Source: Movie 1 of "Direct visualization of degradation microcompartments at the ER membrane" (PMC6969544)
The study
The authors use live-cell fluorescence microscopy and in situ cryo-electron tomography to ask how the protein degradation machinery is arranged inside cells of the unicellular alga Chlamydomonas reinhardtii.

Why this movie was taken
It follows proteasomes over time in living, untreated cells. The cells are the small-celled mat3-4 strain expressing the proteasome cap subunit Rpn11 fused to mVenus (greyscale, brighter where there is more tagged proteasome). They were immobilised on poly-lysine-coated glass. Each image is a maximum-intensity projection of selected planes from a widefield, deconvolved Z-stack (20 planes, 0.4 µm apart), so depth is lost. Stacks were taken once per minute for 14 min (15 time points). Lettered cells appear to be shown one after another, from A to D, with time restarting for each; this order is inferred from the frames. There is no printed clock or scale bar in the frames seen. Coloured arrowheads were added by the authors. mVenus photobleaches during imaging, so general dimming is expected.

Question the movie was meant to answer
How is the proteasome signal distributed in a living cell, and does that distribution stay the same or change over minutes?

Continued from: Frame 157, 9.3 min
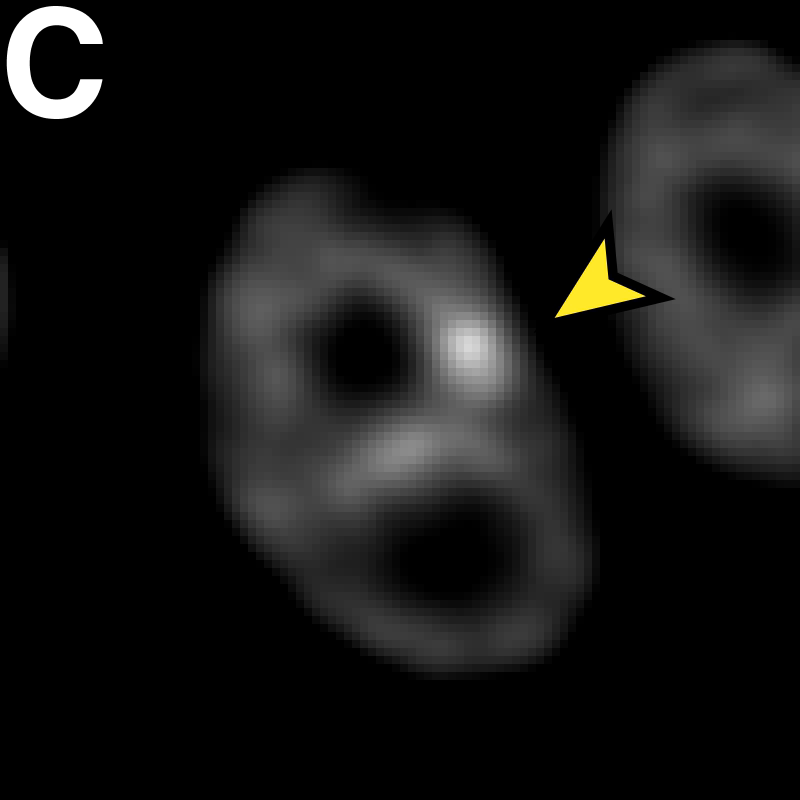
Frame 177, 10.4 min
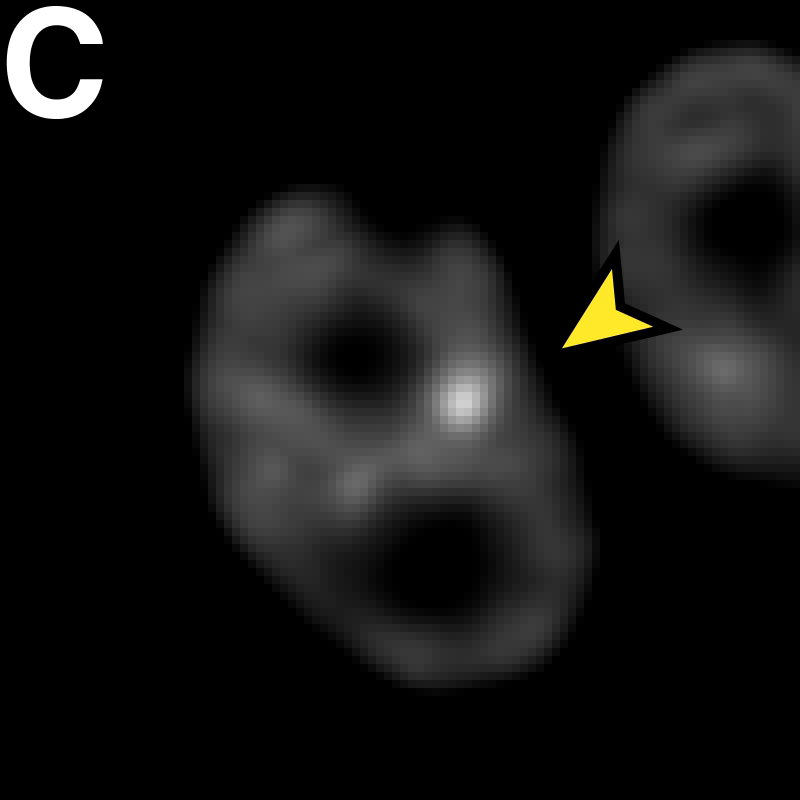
The cell keeps its main proteasome cluster through about five more stacks, probably 5 min, as the cluster moves stepwise along the nuclear edge toward the chloroplast. This continues the direction of the earlier swing, favouring one cluster sliding along the envelope or adjoining ER over separate clusters forming in turn. Its packing varies on the way: the Rpn11-mVenus focus grows a tail, dims, briefly joins the chloroplast-facing arc and stretches. Within the last stack it condenses into a compact, brighter spot. Proteasomes may spread along a membrane and regather, but changing depth could also blur and sharpen the focus.

Between nucleus and chloroplast, the band shifts repeatedly and ends as a weak spot, so that pool remains loosely organised.

The cell's notch alternates between two places at the end opposite the chloroplast base, which fits the two contractile vacuoles known in Chlamydomonas better than tilt alone; minute sampling cannot resolve their cycle.

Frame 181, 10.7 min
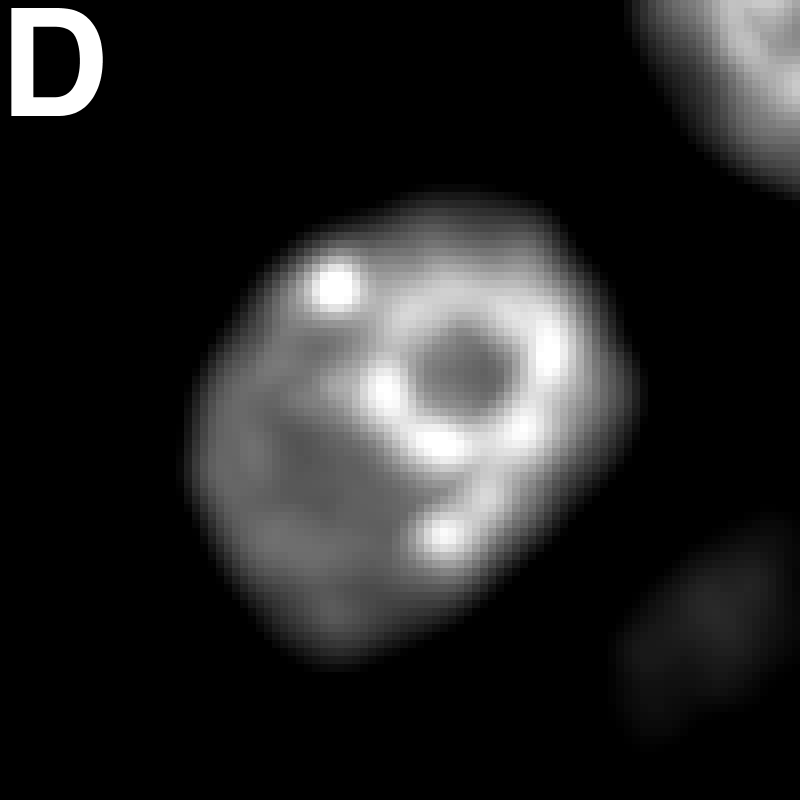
This is a fourth untreated cell at the start of its own series, and it combines both patterns seen so far: proteasomes densely line the nucleus and also form distinct clusters away from it. Rpn11-mVenus makes a closed ring around a darker centre, probably the nucleolus, with several bright patches, mostly on the chloroplast-facing half and one flank. These may be local concentrations at nuclear pores or adjoining ER, or envelope seen edge-on. A neighbouring cell also shows part of a ring.

Two compact foci lie near the cell edge, on either side of the probable chloroplast. One is clearly separate from the nucleus; the other connects to the rim through a band, perhaps cytosol along ER continuous with the envelope. The brightest spots look saturated, so their proteasome content cannot be ranked.

All four cells start with perinuclear enrichment, and the first three then lost much of it. If imaging light or focus drift is responsible, this ring should fade too, while the foci may outlast it.

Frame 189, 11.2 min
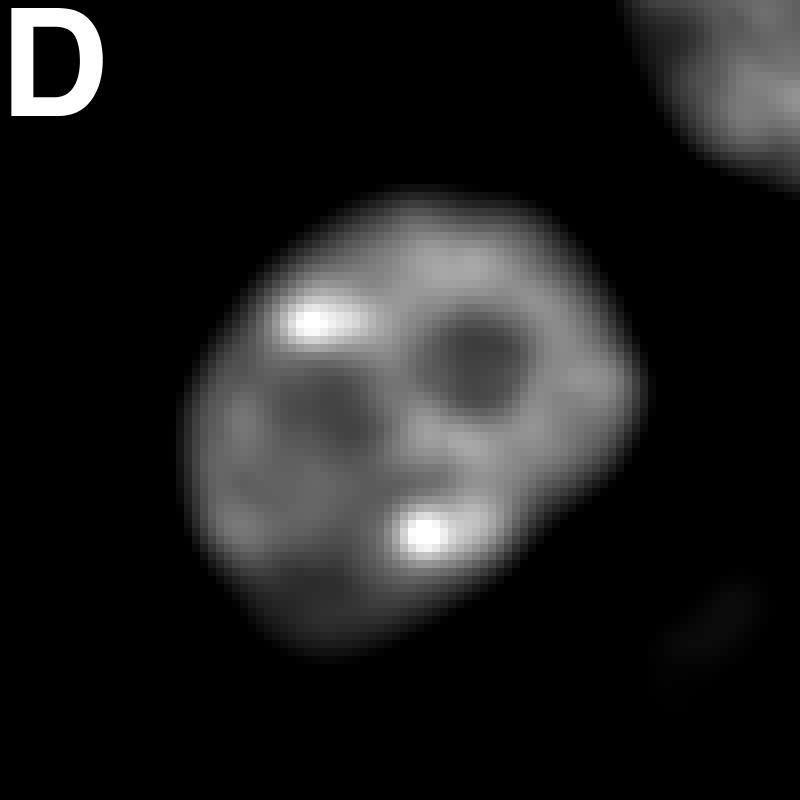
The cell loses most of its perinuclear proteasome enrichment while both peripheral clusters persist, as I predicted. The Rpn11-mVenus ring falls sharply in one stack, probably a minute, first leaving separate arcs, then fading almost to cytosolic level. The neighbour's ring fades too. Early rim loss in all four cells again suggests release from the envelope under imaging light, or a common focus drift. The dark nuclear centre stays clear and deepens, so the nucleus has not simply left the projected planes, although less envelope above and below it could look similar.

The clusters follow different courses. One stretches, then shifts along the cell edge toward the chloroplast, keeping a tail toward the nucleus. The other dims with the band joining it to the rim, then compacts and brightens in the next stack, when the rim is already weak. Proteasomes released from the rim could feed it, but transfer is not visible and refocusing remains possible.

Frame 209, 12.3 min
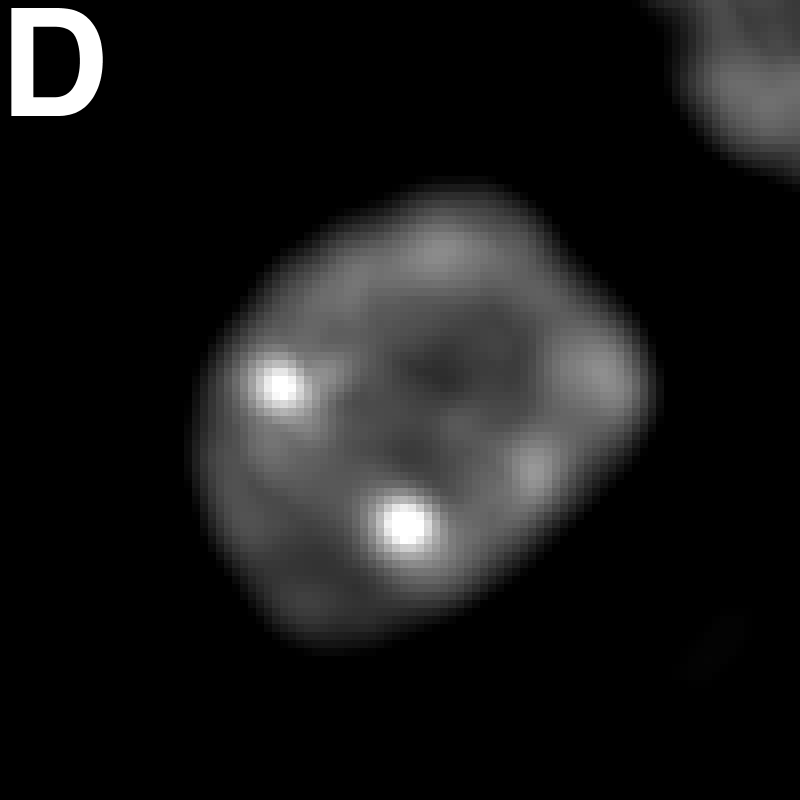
The cell keeps both peripheral clusters for about five more stacks, probably 5 min, but only one holds steady. That cluster loses its shoulder, rounds up and stays saturated while the surrounding cytosol dims, so proteasomes there are probably retained by local substrates or partners. The other drops sharply in one stack, splits briefly into two lobes, stays weak as it shifts along the cell edge toward the chloroplast base, then brightens and compacts again within the last stack. The steady cluster rules out whole-cell defocus, so proteasomes may have left and regathered, or this cluster alone may have moved in depth.

Midway, a weak third focus condenses from the band beside the nucleus and persists, perhaps a new cluster too small to compete with the others.

The dark nuclear centre broadens and merges with the neighbouring dark compartment, which weakens my earlier argument that the nucleus stayed in the projected planes. The foci have nonetheless outlasted the rim signal.

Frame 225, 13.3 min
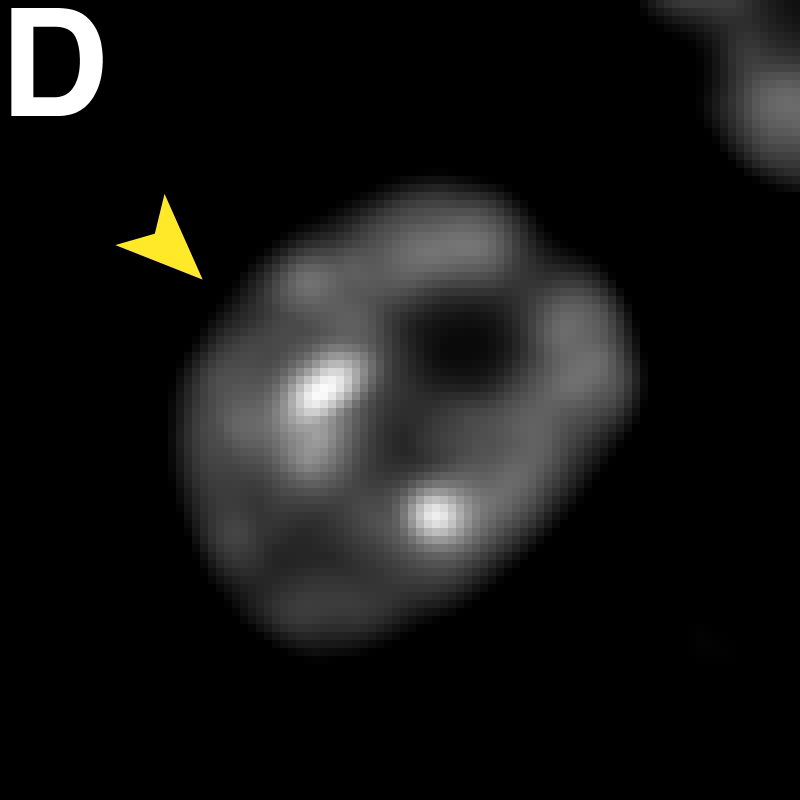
The cell brings two proteasome clusters together, the clearest candidate so far for fusion. A compact Rpn11-mVenus focus (arrowhead) appears against the dark compartment within one stack, already formed. The authors mark it as newly assembled, and they projected every plane that contained puncta, so assembly in under a minute or so is plausible; an existing cluster changing depth is not excluded. Over about two stacks it moves beyond the compartment's edge toward the older peripheral focus, and the gap between them halves. The peripheral focus meanwhile drops, leaves a weak lower spot, then partly recovers. In the last stack the two become one elongated, brighter body with a tail that lies where the lower spot was. Membrane surfaces or cytosolic flow may carry such clusters, but overlap in depth could still mimic merging.

The cluster I called steady also dims in that stack, and the weak third focus disperses or leaves the planes, so persistence has limits.

The dark compartment rounds up and darkens almost to background. The dark centre also deepened as the rim faded in other cells, where it stayed in place, so this may still be the nucleus with its surrounding haze gone; a vacuole or chloroplast lobe in that space cannot be excluded.

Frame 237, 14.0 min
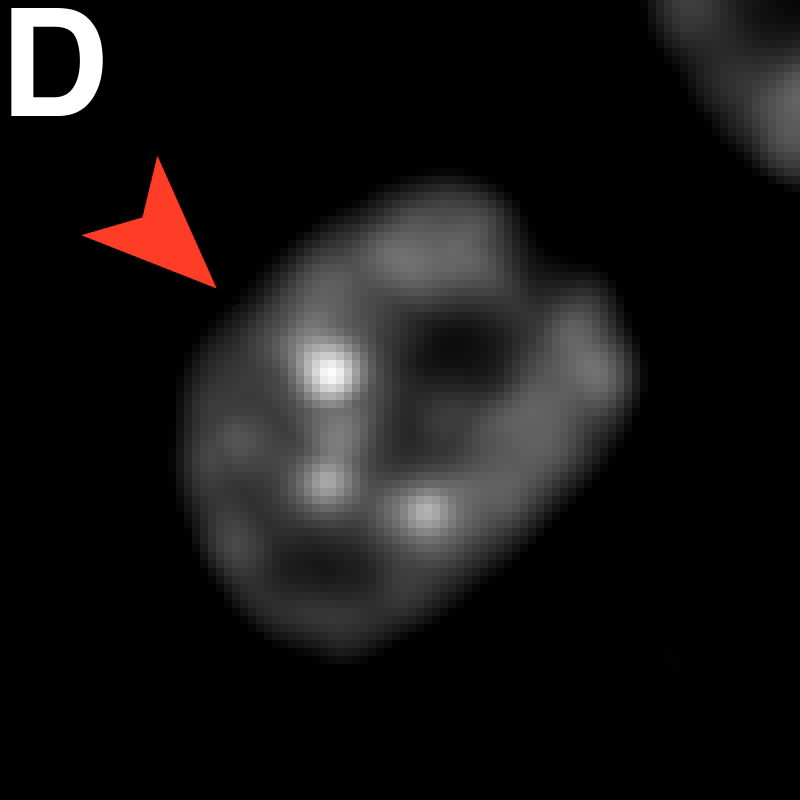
The cell now holds the merged proteasomes in one rounded cluster, which strengthens the case for fusion; the authors also mark it as a fusion event (large arrowhead). Within one stack, the elongated Rpn11-mVenus body becomes a single compact focus. It brightens to saturation in the next stack and dims a little in the last, staying together for probably 2-3 min. It carries about 1.4 to 1.8 times the signal of either focus just before contact, as addition would predict, although the peripheral focus alone had been about as bright earlier. Two clusters merely overlapping in depth would have to stay aligned that long. Rounding suggests that proteasomes or their partners can rearrange within the cluster, as in a liquid-like condensate, but a membrane-bound patch could also compact.

The former tail separates as a weak focus that persists, then regains a faint band toward the main cluster. A weak spot already lay there before contact, so it is probably material the peripheral cluster left behind rather than a product of incomplete fusion. The formerly steady cluster dims further, then levels off, while the main one brightens, so bleaching alone does not explain both.

Across these unstressed cells, proteasome clusters thus persist for minutes yet move, reshape and probably merge, while perinuclear enrichment proves more variable than it first appeared.

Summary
Proteasomes degrade ubiquitin-tagged proteins, and Rpn11-mVenus marks those carrying the cap. In four untreated cells, shown in turn, proteasomes fill the cytosol, are sparse in the probable chloroplast, and concentrate around the nucleus and in compact clusters. Each cell's 15 stacks, 14 min, are compressed into about 3.3 min of labelled time.

- Cell A (0.0-3.3 min): its cytosolic cluster persists, dipping and recovering, while a second condenses within about three stacks.
- Cell B (3.6-6.9 min): a new peripheral cluster forms, loosens and tightens, while the perinuclear one fades, returns and weakens again.
- Cell C (7.1-10.4 min): part of the rim is retained as a cluster that shifts along the nuclear edge toward the chloroplast.
- Cell D (10.7-14.0 min): its ring fades while two peripheral clusters remain. A new focus appears, meets one of them near 13.3 min, and the two round into one by 14.0 min.

Perinuclear enrichment falls early in every cell. Proteasomes in clusters are probably held by local substrates or partners. No membrane or substrate is labelled here, but tomography in this alga found proteasomes at the nuclear pore basket and clustered at the outer envelope or ER, where misfolded ER proteins are degraded [PMC11911490].

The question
The movie shows an uneven distribution that changes over minutes: dim cytosol, perinuclear enrichment and a few bright foci (0.0, 4.3 and 10.7 min). Clusters appear, brighten, dim and shift, while some last for many stacks (7.8-10.4 min in cell C; 11.2-14.0 min in cell D). Opposite changes within one cell, as at 14.0 min, rule out bleaching as the sole cause. The authors mark one newly assembled cluster in each cell and projected every plane containing puncta, which makes clusters simply entering or leaving view less likely.

The movie does not settle whether every change is real redistribution. Projection discards depth, the brightest foci saturate, and minute sampling can confuse one focus with another. Fusion in cell D is well supported but not proven. Rim loss may be an imaging or focus effect, and cluster composition and activity remain unknown. Notches at the end opposite the chloroplast base are probably contractile vacuoles, and do not track cluster brightness in cell B.

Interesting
1. Perinuclear signal fades within the first three or four stacks in all four cells, for example from about 3 to 1.8 times the typical cell signal in cell C. Neighbours and cells in the companion fusion movie do the same, while foci remain. Proteasomes may leave the envelope under imaging light, or focus may drift. The pattern is fairly certain, its cause is not. Test by varying light dose and imaging full volumes with a nuclear pore marker.

2. Two foci in cell D approach steadily, join and round up into a brighter one (12.8-14.0 min), and pairs also join in the companion movie. A smaller focus beside them was already there before contact. The clusters may be liquid-like, or membrane patches that coalesce. Confidence in joining is fairly high, in its mechanism low. Test with fast volumetric imaging, photobleaching recovery within clusters, and an ER marker.

3. The cluster in cell C follows the nuclear edge toward the chloroplast (9.3-10.4 min). It may travel on the envelope or adjoining ER, though successive clusters could mimic this. Confidence is low to moderate, from one cell. Test by tracking clusters with ER and envelope markers, with and without cytoskeletal inhibitors.

